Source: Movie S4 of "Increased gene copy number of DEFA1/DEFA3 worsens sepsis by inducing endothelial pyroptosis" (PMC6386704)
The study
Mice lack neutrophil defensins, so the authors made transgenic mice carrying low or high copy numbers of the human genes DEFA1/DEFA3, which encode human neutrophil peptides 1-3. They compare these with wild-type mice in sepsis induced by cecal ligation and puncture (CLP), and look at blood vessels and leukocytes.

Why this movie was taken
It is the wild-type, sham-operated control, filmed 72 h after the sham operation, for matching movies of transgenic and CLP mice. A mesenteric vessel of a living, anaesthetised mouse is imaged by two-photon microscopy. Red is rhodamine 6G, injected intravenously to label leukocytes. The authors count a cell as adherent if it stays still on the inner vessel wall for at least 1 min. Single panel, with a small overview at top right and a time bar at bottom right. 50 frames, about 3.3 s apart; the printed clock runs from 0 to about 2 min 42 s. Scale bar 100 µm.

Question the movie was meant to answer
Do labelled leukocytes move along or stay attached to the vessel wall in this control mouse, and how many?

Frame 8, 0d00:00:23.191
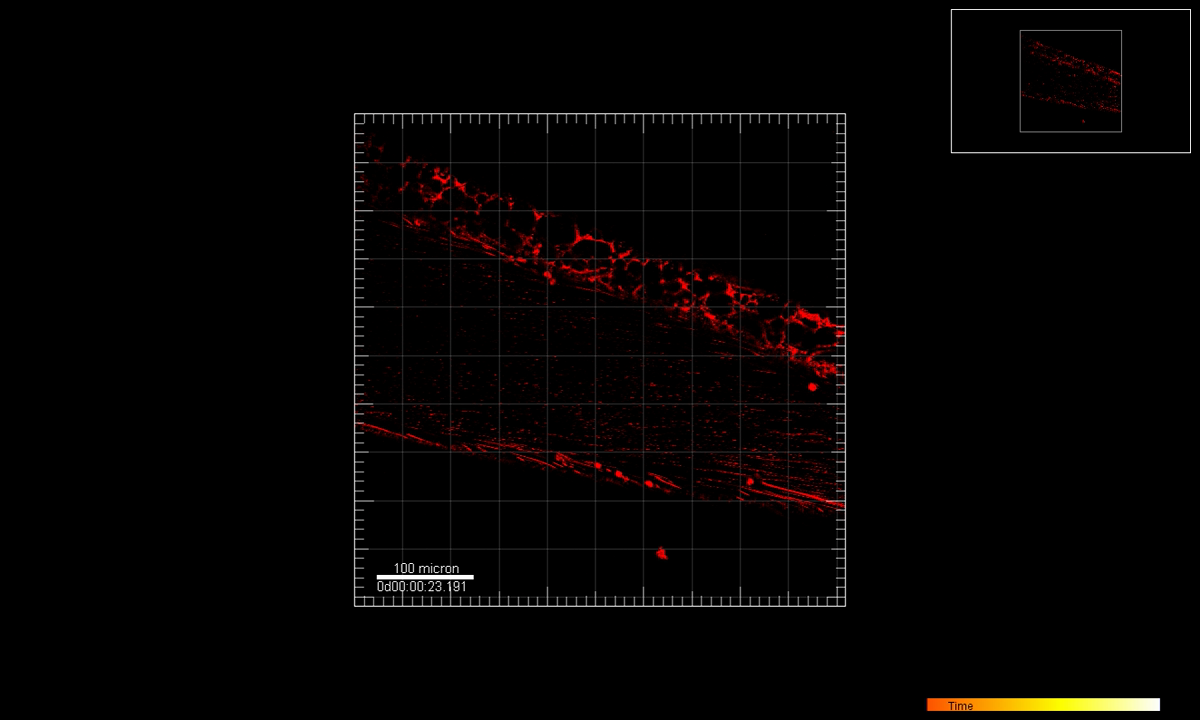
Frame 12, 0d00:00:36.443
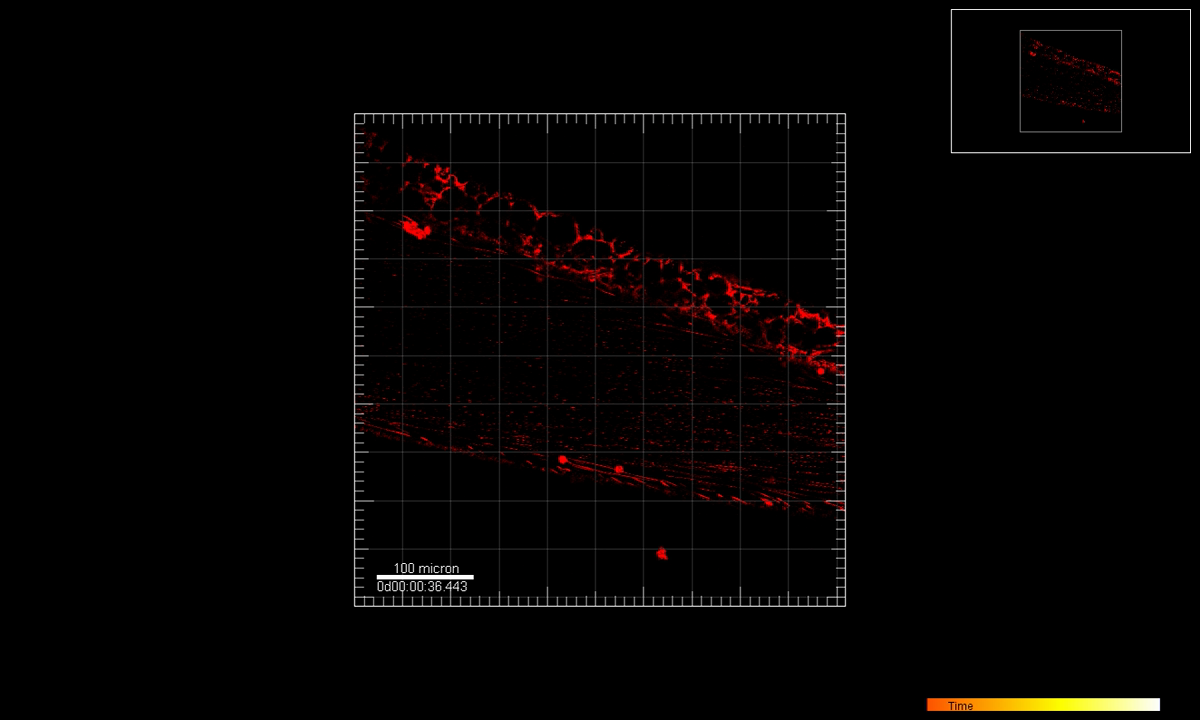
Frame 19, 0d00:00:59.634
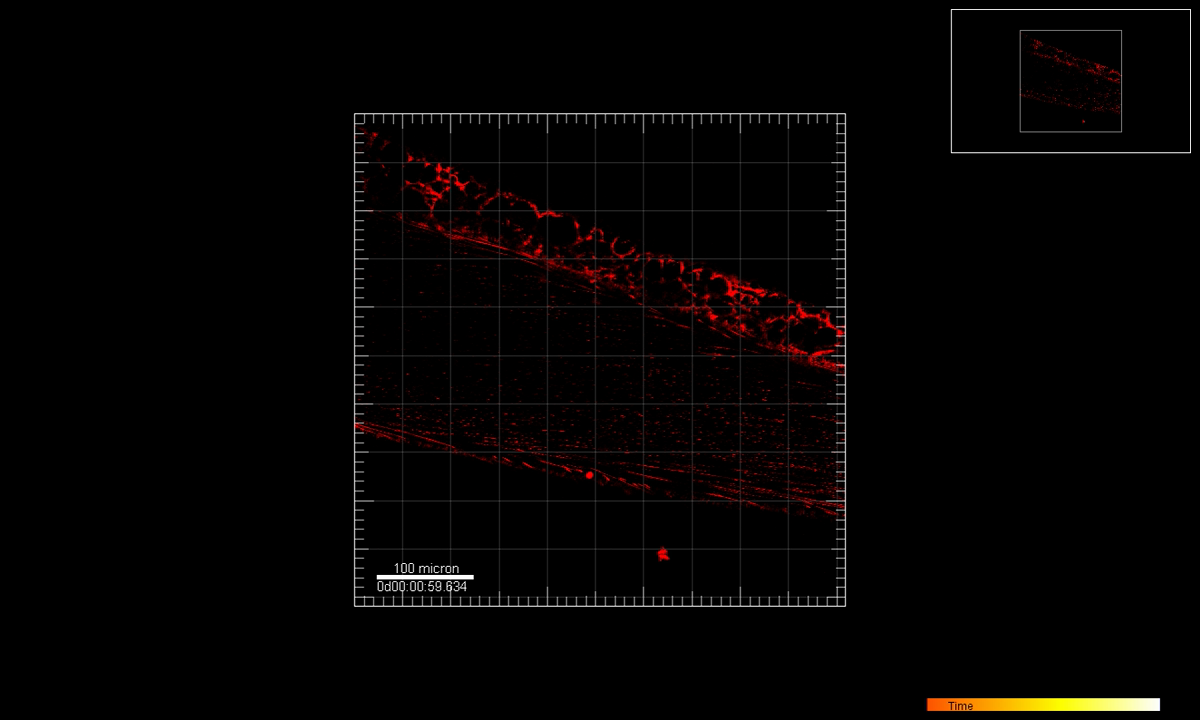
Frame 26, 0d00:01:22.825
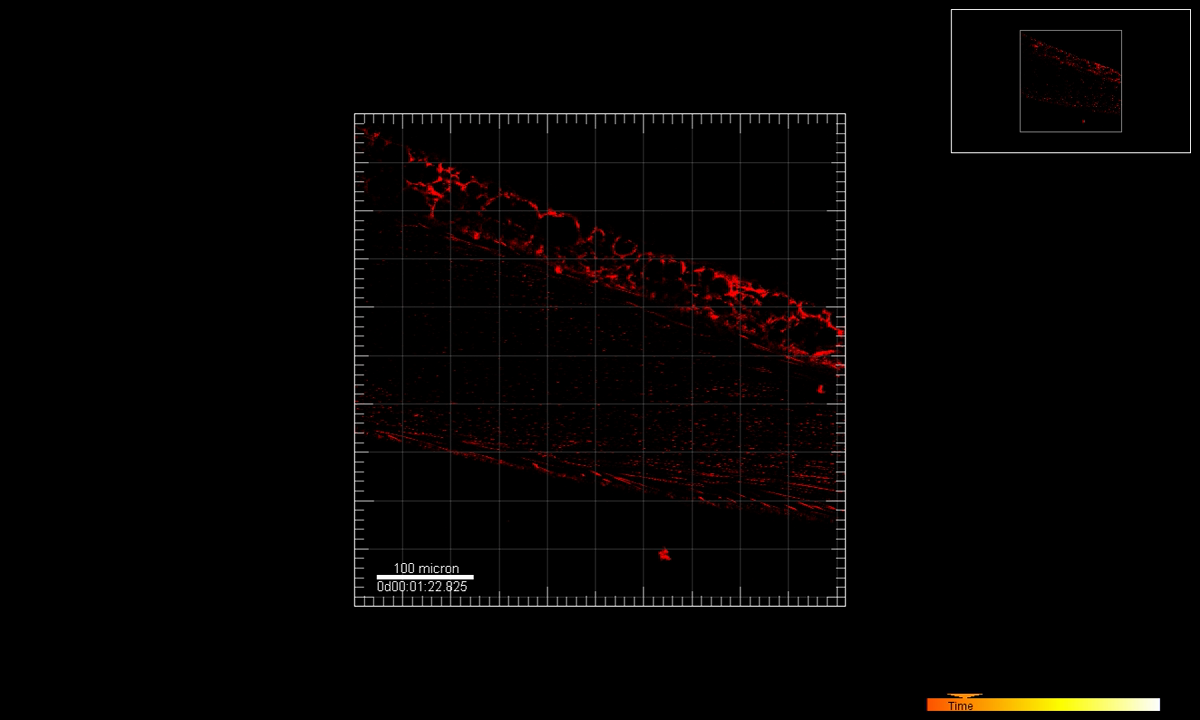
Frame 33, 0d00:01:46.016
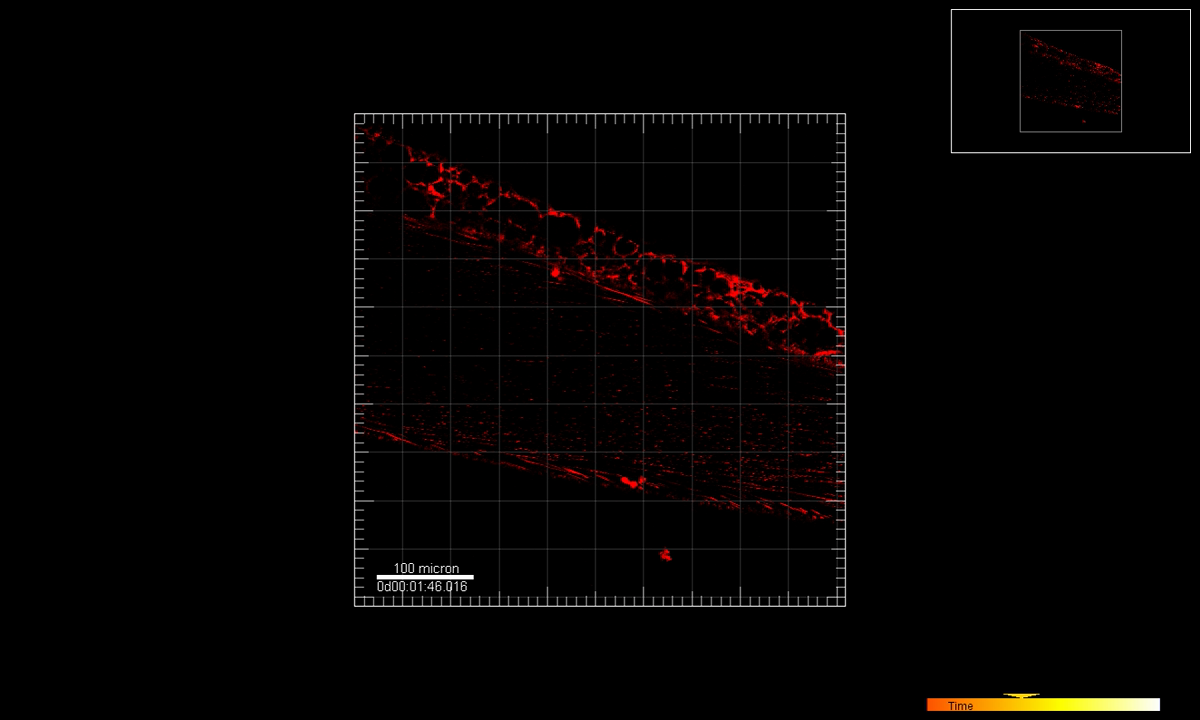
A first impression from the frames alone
One fat-side site holds a round body again and again; it may be a single held cell that drops in and out of view. A round body lies at almost the same place in frames 6, 24, 29, 40, 41 and 43, within roughly 5-8 µm by eye, and is absent or unclear in many frames between. The earlier notes read this as successive visitors. Their finding that a body is no likelier in the next image than in later ones also fits a fixed cell, adherent or just outside the endothelium, that moves in and out of the focal plane with breathing or gut motion. If so, the adhesion count of zero would be too low by one in this control. Frames 12-13 show that free groups also pass along this wall, so visitors remain a good explanation. Repeated position is seen; a single cell is inference.

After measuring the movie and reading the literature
Repeat visits at one wall spot, probably passers-by
In one healthy control mouse, bright blood cells show up five separate times at one spot on a vessel wall, coming and going while the fat beside them looks unchanged, so they are most likely different cells passing by rather than one stuck cell that was missed.

In this wild-type sham mouse a bright, leukocyte-sized round body is seen repeatedly at one place on the fat-side wall. The first reader was right about that: all six named frames fall within about 8 µm after drift correction. Including frames 14, 39 and probably 42, the site is occupied in 9 of 50 frames, in five separate visits. The question is whether this is one held cell slipping in and out of focus, which would mean an adherent cell was missed.

The decisive tests, single-depth images and video rate, cannot be run on the published film, and no label identifies a cell. What can be measured is against the single held cell. At 10 of 10 moments when the site fills or empties, the fat beside it changes no more than at other steps (correlation 0.956-0.989; P=0.70). The site is empty in frames 44-50 although the fat is as sharp as before. In frames 39-43, where the site is occupied longest, the body moves at all four steps, including about 18 µm one way and 15 µm back, while the fat moves by less than a pixel. In the septic movies, long-lived spots are missing from few images (median occupancy 1.0, 0.88 and 0.90; 74, 8 and 5 tracks), though that comparison favours steady cells by construction.

Some measurements limit this reading. The depth seen drifts over the film: early and late fat hardly match, and a fixed body outside the vessel fades from 83 to 10 pixels. The occupied frames 39-43 are slightly bunched (P=0.046, uncorrected), so one cell may have paused for seconds, far below the authors' one-minute rule. I could not measure rolling directly on this wall.

The site is not unique: it is one of three busy places on its wall, and two of three walls tested in the other sham movies are also uneven. Visits exceed a uniform scatter (P=0.023) but not a smoothly varying one (P=0.18). A curved wall crossing a thin optical plane may suffice; slow patches are possible and untested.

The paper's own sham figure, S4, shows rolling at about 23 µm/s and almost no adhesion. At that speed a cell moves about 76 µm between images, so successive visitors are expected. Resting mesenteric veins in PMC3919751 likewise show many rollers and few adherent cells. Depth motion is a known hazard of the method.

Conclusion: the repeated position is seen; the single held cell is not supported at this one site, which gives no reason to raise the control's adhesion count. The passers-by explanation is inferred.

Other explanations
1. One held cell leaving and re-entering focus through all 5 visits: about 5%. For: named positions within 8 µm; slow depth drift is real. Against: no fat change at 10 of 10 transitions; empty 34-38 and 44-50; back-and-forth jumps of 15-18 µm. Remaining probability is for one cell revisiting by other means, such as swinging on a tether (untested).
2. One cell pausing for seconds in 39-41 or 39-43 while other visits are other cells: about 25%; this is inside the main claim. For: 3 consecutive saturated frames, bunching P=0.046. Against: moves 12 px (13 µm) in 6.6 s, then jumps the other way. It would be well under 60 s.
3. A truly sticky or slow patch of endothelium: about 12-20%. For: 9-frame peak vs uniform null mean 6.2 (P=0.023); uneven walls in two shams. Against: not beyond a smooth density (P=0.18); 1 of 3 such places on this wall; focus and wall geometry suffices.
4. Fixed fat or stromal crescent: under 3% for the bright bodies; it may contribute in 30 and 42.
5. Noise, duplicate or spliced frames: under 1%; all 49 adjacent pairs differ.

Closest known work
Nearest is PMC6386704 itself (opened): rolling leukocytes and almost no adhesion in WT sham mice. Same phenomenon; it does not analyse individual sites.
PMC3919751 (opened, passages): rhodamine 6G leukocytes in resting mouse mesenteric veins, 63 rolling per min at about 61 µm/s and about 1.3 firmly adherent. Same: many rollers, few adherent. Differs: other microscope, no site analysis in the passages read.
PMC7187339 (opened, passages): review of motion artefacts, including depth motion, in two-photon intravital imaging. It makes the first reader's rival a recognised hazard.
PMC9715433 and PMC8437435 (not opened; search summaries): hot spots for transmigration, not rolling.
Left as new: only an unproven unevenness of where cells are seen along the wall.

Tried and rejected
Corrected on checking: I first said two bodies were at the site in 14 and 24; in 14 the second is 25 px (26 µm) away and is not at the site, and in 24 it is 11 px away and dim. Occupied frames sharper than empty: no (p=0.56). Detector blindness as cause of the gaps: recall 100%, but this cannot test loss out of plane. Body size as identity: 47 +/- 11 px at the site, 58 +/- 27 elsewhere, uninformative. Rolling speed from lag-one displacements: inconclusive on this wall; other wall z=4.7 at +100-120 µm from 4 pairs among 20 bins, not relied on. Persistence without background subtraction: high everywhere from static fat, discarded. Long tracks after background subtraction were absent from sm01 (longest 4 frames); without it, 5 transient tracks were found. The sm05 lower wall showed no unevenness (P=0.197).

